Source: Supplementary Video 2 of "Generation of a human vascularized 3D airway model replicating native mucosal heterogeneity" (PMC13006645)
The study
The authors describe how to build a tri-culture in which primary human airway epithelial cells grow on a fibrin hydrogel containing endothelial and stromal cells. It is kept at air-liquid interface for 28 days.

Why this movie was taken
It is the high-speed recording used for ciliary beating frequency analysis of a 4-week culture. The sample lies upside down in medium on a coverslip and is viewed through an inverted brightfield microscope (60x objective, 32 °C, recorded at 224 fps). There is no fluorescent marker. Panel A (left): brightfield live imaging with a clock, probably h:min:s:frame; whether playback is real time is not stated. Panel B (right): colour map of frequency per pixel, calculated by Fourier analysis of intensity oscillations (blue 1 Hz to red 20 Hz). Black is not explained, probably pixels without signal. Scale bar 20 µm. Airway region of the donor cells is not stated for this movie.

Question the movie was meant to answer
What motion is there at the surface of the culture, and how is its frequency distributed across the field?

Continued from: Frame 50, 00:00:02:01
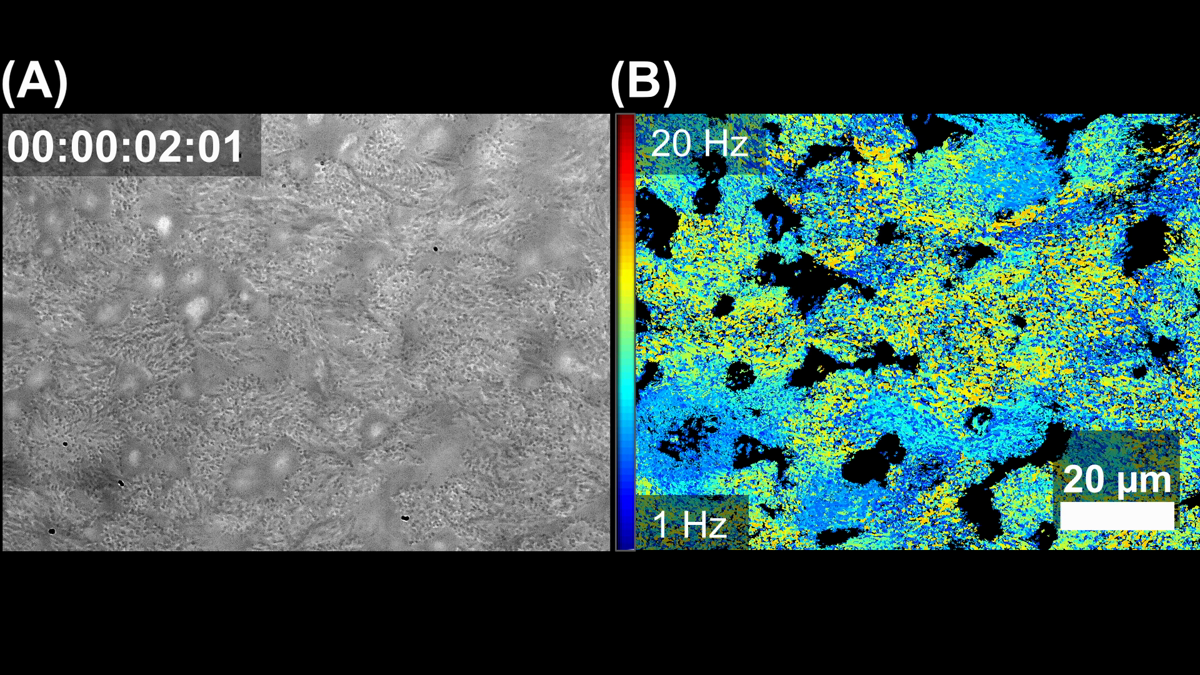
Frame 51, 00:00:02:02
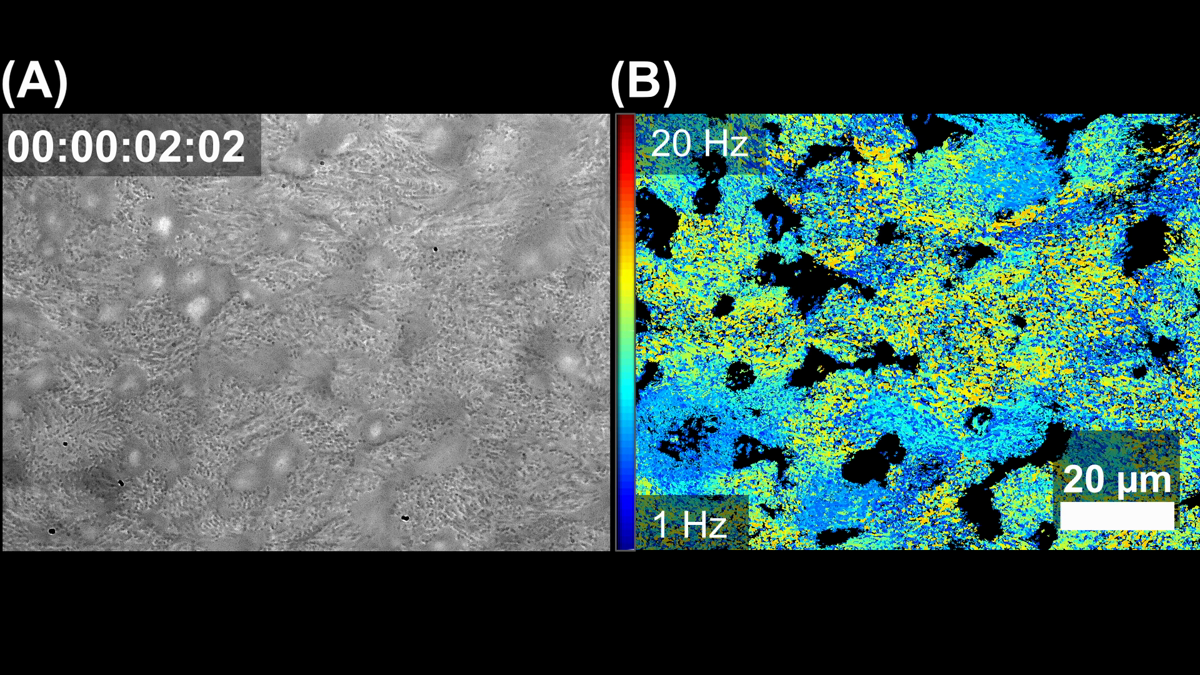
The ciliated cells swing on, and the central top that seems to lack moving cilia is now uncovered more fully. The central bare patch has gained a second smooth area at its right end, where streaks lay one count ago. Together they roughly match the elongated mapped gap, so that arm probably has no beating cilia of its own and is crossed by neighbours' shafts.

Below the elongated bright body, the splayed shafts have become mostly dots and short marks. The seam is hard to see while cilia stand upright, but the remaining streaks on its two sides still differ in axis, as they have throughout. It is therefore probably a lasting border between groups of cilia that is conspicuous only when they lie over.

Up and to the right of the centre, oblique shafts return along their usual axis, three counts after 01:23. Below the bright oval body, the curved cilia look longer and flatter than one count ago, and their arrangement again resembles the one four counts earlier, so that group keeps its rhythm of about 6 Hz if the clock is real time.

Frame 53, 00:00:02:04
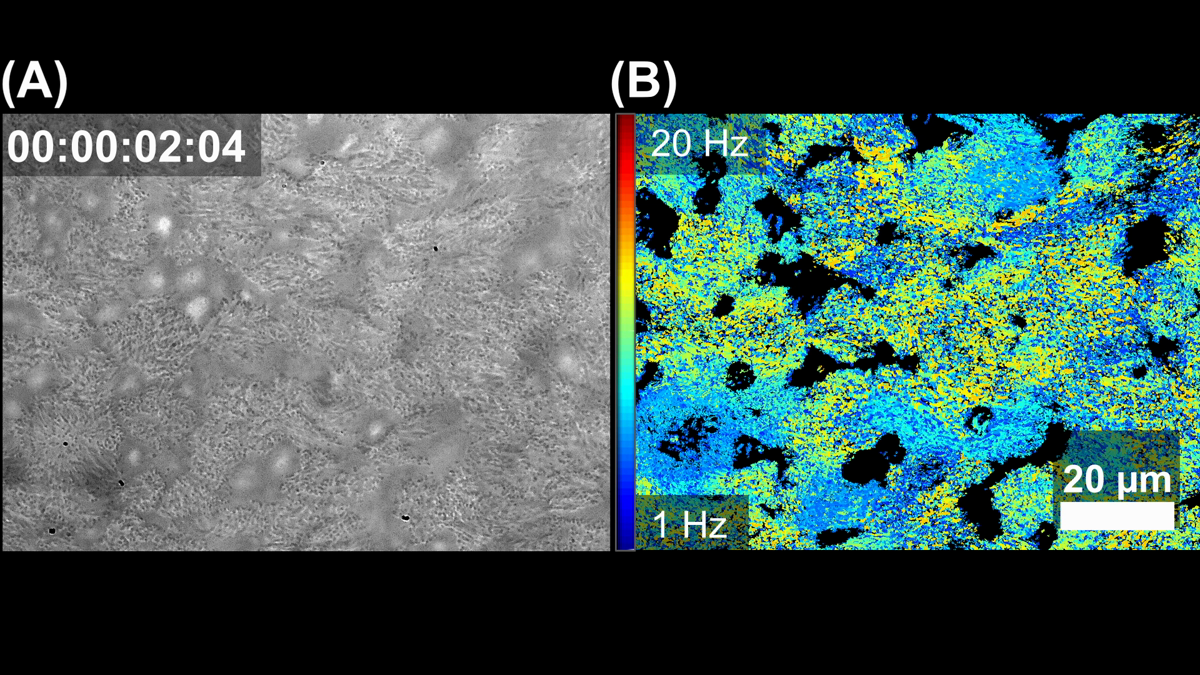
The ciliated cells complete another swing, and the right arm of the central bare region behaves as a surface brushed from outside. That arm is smooth at 02:02, crossed by streaks at 02:03 and largely smooth again now, while the broader left part stays bare. Since the arm roughly follows the elongated mapped gap, neighbouring cells' cilia probably sweep over a top without moving cilia of its own; such passing shafts apparently need not register as signal in the map.

Below the bright oval body near the top edge, long flat shafts rise into dense dots and bristles, then partly lie down again as short curved rows. Below the elongated bright body the order is opposite: dots, then shafts, then dense dots and short slanted rows. A steady phase delay is unlikely to explain this, because the first group has repeated every four counts (about 6 Hz) and the second after two, seven and nine counts (about 10–11 Hz), if the clock is real time. They more probably beat at different frequencies and drift through all phase relations.

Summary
Multiciliated cells keep this airway surface in continuous motion. Dynein is known to bend each cilium, and cilia swing repeatedly between near-upright postures (dots) and lying over (parallel shafts), while the cell bodies hold their places. Groups spanning about one to several cells change posture together, as below the rounded central body, where cilia come upright at 00:11 and thin at 00:12. Groups keep their own local axes: the oblique shafts right of the centre return at 00:12, 00:20, 01:12 and 01:15, and beneath the elongated bright body two groups differ by about 25° throughout. They also keep their own rhythms. If the clock is real time, cilia below the bright oval body near the top edge repeat every four counts (about 6 Hz) from start to end, and those below the elongated body every two to two and a half (10–11 Hz). The oblique group repeats every three (8 Hz, or faster if beats are skipped). Some smooth areas, such as the central bare patch, persist to 02:04 and match mapped gaps; these are probably non-ciliated tops brushed by neighbours. I saw no change in beating over about two seconds of clock time.

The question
The movie largely answers this. The motion is clear: cilia beat across nearly the whole surface, with local agreement but no common phase (00:00–00:02, 00:19–00:21, 01:11–01:15). The frequency distribution comes from the map, present unchanged in every frame. Signal covers about 85% of the field, mostly 5–14 Hz with a middle value near 9: patches one to a few cells wide at 6–8 Hz, broad areas of 9–13 Hz finely mixed with slower pixels, and gaps probably without detectable beating. The visible repeats are independent support: where the map is slow the cilia generally repeat slowly, and where it is fast they repeat faster, as expected if the clock is roughly real time. The oblique group is an exception, since few of its mapped pixels lie near 8 Hz. Images 42 ms apart cannot follow a stroke or resolve beats above 12 Hz, so effective-stroke direction, a metachronal wave and mucus transport were not shown.

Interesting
First, neighbouring groups a few cells apart differ in frequency, not just in phase, so no single metachronal wave can span them. A cilium crossing a pixel twice per beat could make a slow beat look fast, but below the elongated body cilia do not repeat at half the mapped rate, so their faster beat looks real. Moderate confidence; test by tracking single shafts at 224 fps and inspecting full pixel spectra for harmonics, especially where fast and slow pixels mix.

Second, several bright bodies, including the main cluster, fall roughly on mapped gaps. They may be bulging secretory cells among ciliated neighbours, though mucus or shed cells would look similar. Low to moderate confidence; test by staining the same field for acetylated tubulin, MUC5AC and cell borders.

Third, local axes recur but differ between groups, yet this need not make transport inefficient. In other human bronchial cultures, cilia do not all beat along the flow locally but share an average direction at large scale (PMC7242329), and the paper's companion Video 3 shows bright particles circling across an insert at a marked 80–160 µm/s, though whether it is the same sample is not stated. Test with basal-foot orientation and tracer beads in this field. The dark specks are no substitute: all shift together by under 1 µm between 00:00 and 02:04, more like dirt in the optics with a drift-corrected image than particles carried by cilia. Such correction would also hide shared cell drift.

